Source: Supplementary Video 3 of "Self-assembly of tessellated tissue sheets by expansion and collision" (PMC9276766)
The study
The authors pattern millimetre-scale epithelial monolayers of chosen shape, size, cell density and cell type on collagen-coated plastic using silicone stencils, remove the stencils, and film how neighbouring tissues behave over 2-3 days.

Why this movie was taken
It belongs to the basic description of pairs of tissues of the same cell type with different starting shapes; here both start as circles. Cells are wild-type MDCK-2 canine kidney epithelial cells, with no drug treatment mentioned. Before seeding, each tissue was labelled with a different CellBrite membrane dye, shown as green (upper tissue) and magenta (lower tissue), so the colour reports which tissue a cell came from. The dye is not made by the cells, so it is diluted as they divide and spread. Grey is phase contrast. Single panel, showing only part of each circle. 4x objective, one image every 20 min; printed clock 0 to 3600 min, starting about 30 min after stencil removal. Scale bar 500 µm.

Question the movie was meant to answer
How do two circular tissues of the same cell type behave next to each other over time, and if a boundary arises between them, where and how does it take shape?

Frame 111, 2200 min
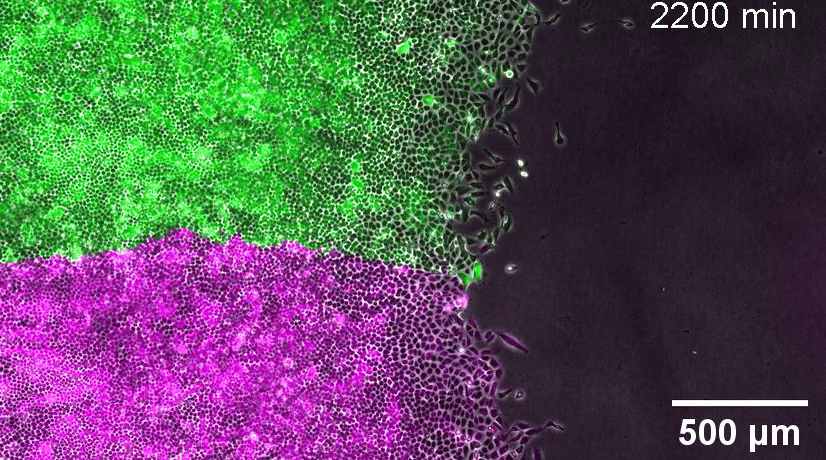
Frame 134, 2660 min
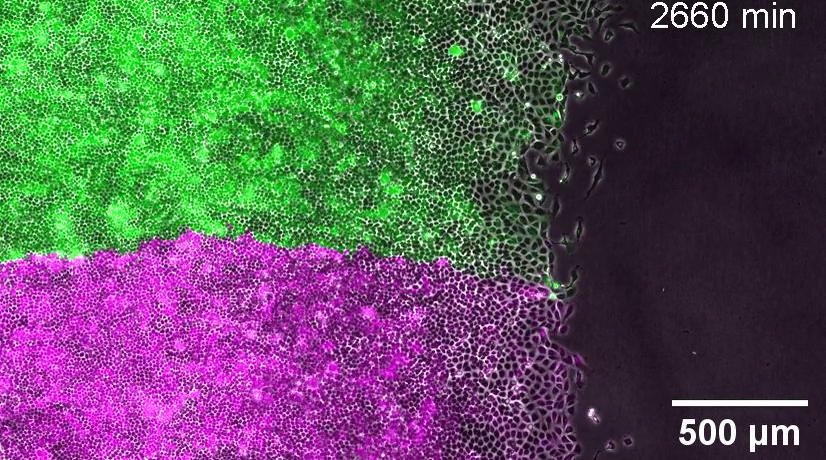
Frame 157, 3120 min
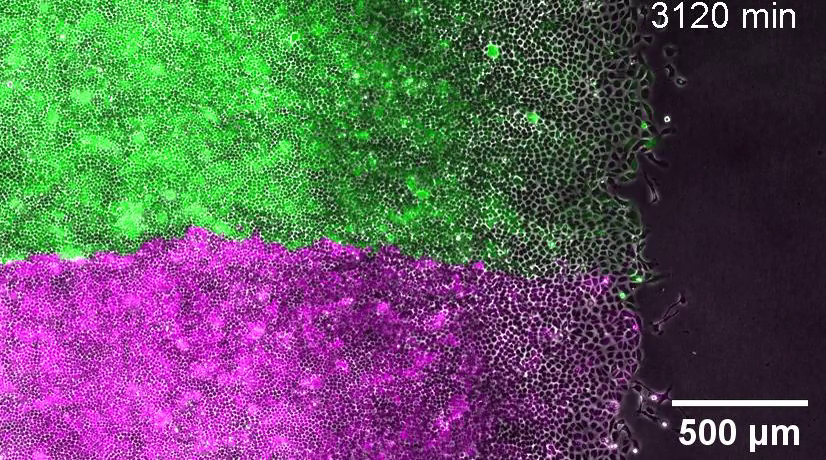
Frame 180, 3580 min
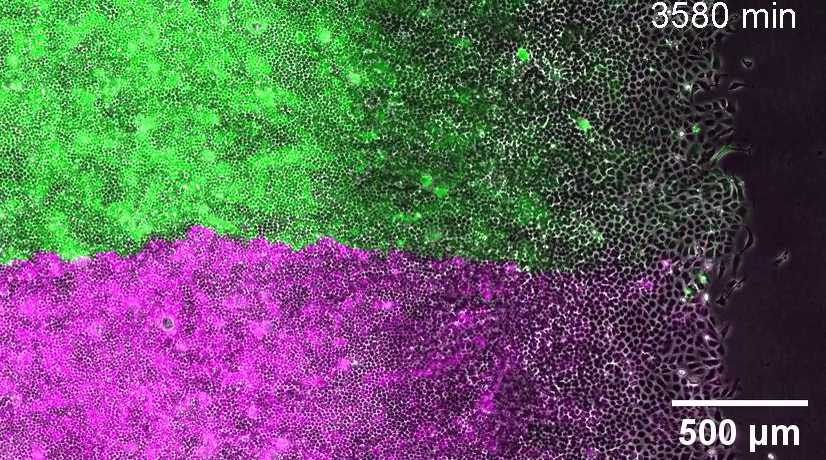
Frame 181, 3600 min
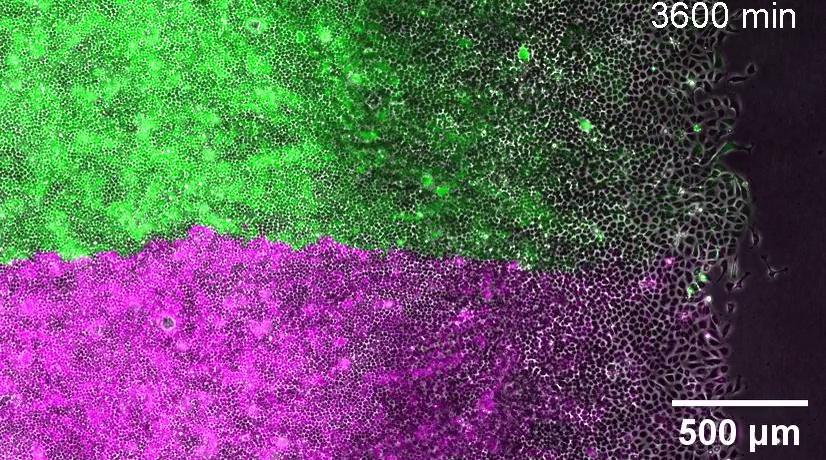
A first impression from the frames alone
A multicellular ring or blister appears late in the arrested core. Frames: a round structure roughly 45 µm across, with a pale rim and darker centre, emerges in the lower tissue at about 3280-3380 min and stays at the same place to 3600 min. A smaller dark spot appears nearby at 3480 min. Established knowledge: confluent MDCK sheets pump fluid basally and can lift into domes. Inference: the resting core may be starting to act as a mature transporting epithelium, so stopping migration and gaining function may coincide. A dying cell group, extrusion site or settled debris could look similar at 4x.

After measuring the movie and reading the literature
Late blister-like rings in a crowded kidney-cell sheet
About 55 hours into one film, two small ring-shaped spots appear in the crowded parts of two kidney-cell sheets, and one of the two partly fills in and comes back within about two hours, which fits the well-known fluid blisters of these cells somewhat better than a hole or dying cells, though no height or pumping was measured.

No height, z-series, pump inhibitor or death stain exists for this movie, so what lies inside the rings is inferred.

Two sheets of MDCK kidney cells meet and grow crowded behind their edges. The first reader noticed a round structure in the lower sheet late in the film and suggested a fluid blister. The structure is real. It becomes a ring at about 3300 min, 300 µm below the seam, and is present at the end. Its low-dye centre is about 37 µm wide, the whole disturbed disc 80-90 µm.

The reader missed two things. First, the ring partly fills in at frames 173-175 and reopens: the dye ratio goes 0.50, 0.79, 0.43. None of 102 control sites swings as much. Second, a similar ring appears in the upper sheet near frame 165, but it does not flicker. So there are two rings, one of which flickers.

What are they? Bare gaps earlier in the film are a useful comparison. Ring interiors are brighter than their surroundings in 10 of 10 ring-frames, and 9 of 10 exceed every non-seam gap detection. That argues against plain bare plastic, although crowded neighbours could brighten a small hole, and one very narrow gap looks similar. Refilling within tens of minutes and reopening suits a blister better than a wound, by inference. MDCK cells form domes when highly confluent, after about three days on patterned glass. I put a labile dome at about 55%, a hole at 23%, dying or extruding cells at 18%.

Several measurements count against a confident reading. The first ring formed in a patch already poor in dye, and some control sites lost as much dye without a ring. Neighbouring cells moved in and out with the first ring's refill and reopening, but not at its first opening, and the second ring shows no local movement. Repeated bright cell events preceded the first ring. The core is slightly brighter in the frame where it fills, though controls do not follow.

The wider idea, that stopping migration and gaining transport coincide, is untested. The five companion movies opened cannot settle repetition: they end too early, are too coarse, or use another set-up. The paper does not report the rings; its Fig. 1 and Supplementary Figs 1-2 show no tissue interior at this detail. As biology, MDCK domes are long known. What remains is a near-simultaneous onset in two tissues, from two rings, possibly chance. Filming past 60 h with z-stacks and ouabain would decide.

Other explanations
1. Small hole in the monolayer, perhaps after extrusions (about 0.23). For: low dye centre, dye-rich rim, bright events first; the narrowest closing gap can look similar (frame 48: G 85, M 37 at centre; one gap at frame 27 reaches phase ratio 1.26, overlapping ring 2 at frame 181, 1.22). Against: 9 of 10 ring-frames are brighter than every non-seam gap detection. Caveat: gaps are from early thin tissue; thick crowded neighbours could brighten a hole.
2. Dome that leaks or ruptures, i.e. dome then hole: fits ring 1's flicker and low dye; cannot be separated from the two above and is not counted separately.
3. Dying or extruding cell cluster with unlabelled debris (about 0.18). For: repeated bright events at the ring 1 site at frames 138-166. The small dark spot may be this. Against: coherent ring many cells wide, about 5 h, reversible dye loss in ring 1. No stain to exclude it.
4. Settled or floating debris (about 0.03). For: one-off objects. Against: fixed place, growth, loss of dye beneath (assumes an inverted microscope).
5. Focus, brightness or compression artefact (about 0.01 for the rings). For: small brightness rise at frame 173. Against: local, more than 15 frames, two sites, neighbours sharp.

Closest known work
Nearest: PMC10690596 (passages opened), MDCK domes. Same: highly confluent, halted migration, about 3 days, tens of µm, can contract. Differs: templated on 95 µm non-adhesive spots with AFM proof; here untemplated, in colliding free tissues, without proof of lift-off. It cites Leighton 1969 and Latorre 2018 for MDCK domes (not opened).
PMC13469578 (passages opened): spontaneous MDCK holes, a model. Same: opening without external load. Differs: says experimental holes form on soft, not stiff, substrates; the present dish is plastic.
PMC7498264 (passages opened): dense, almost quiescent cores of large expanding MDCK tissues. Same context; passages returned describe no domes or holes.
Left as new: only near-simultaneous onset in two tissues, n=2 rings, one movie.

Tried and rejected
A ring detector was swamped by the seam; only off-seam hits were usable. Minimum-dye tracking before frame 165 jumped to another dye-poor patch. Dye drop alone rejected as proof, since controls in each tissue fell as far. Radial motion rejected as general evidence because it supports only ring 1's refill and reopening. Dye comparison with gaps is partly circular through selection; kept only phase. Video 6 could not be opened.

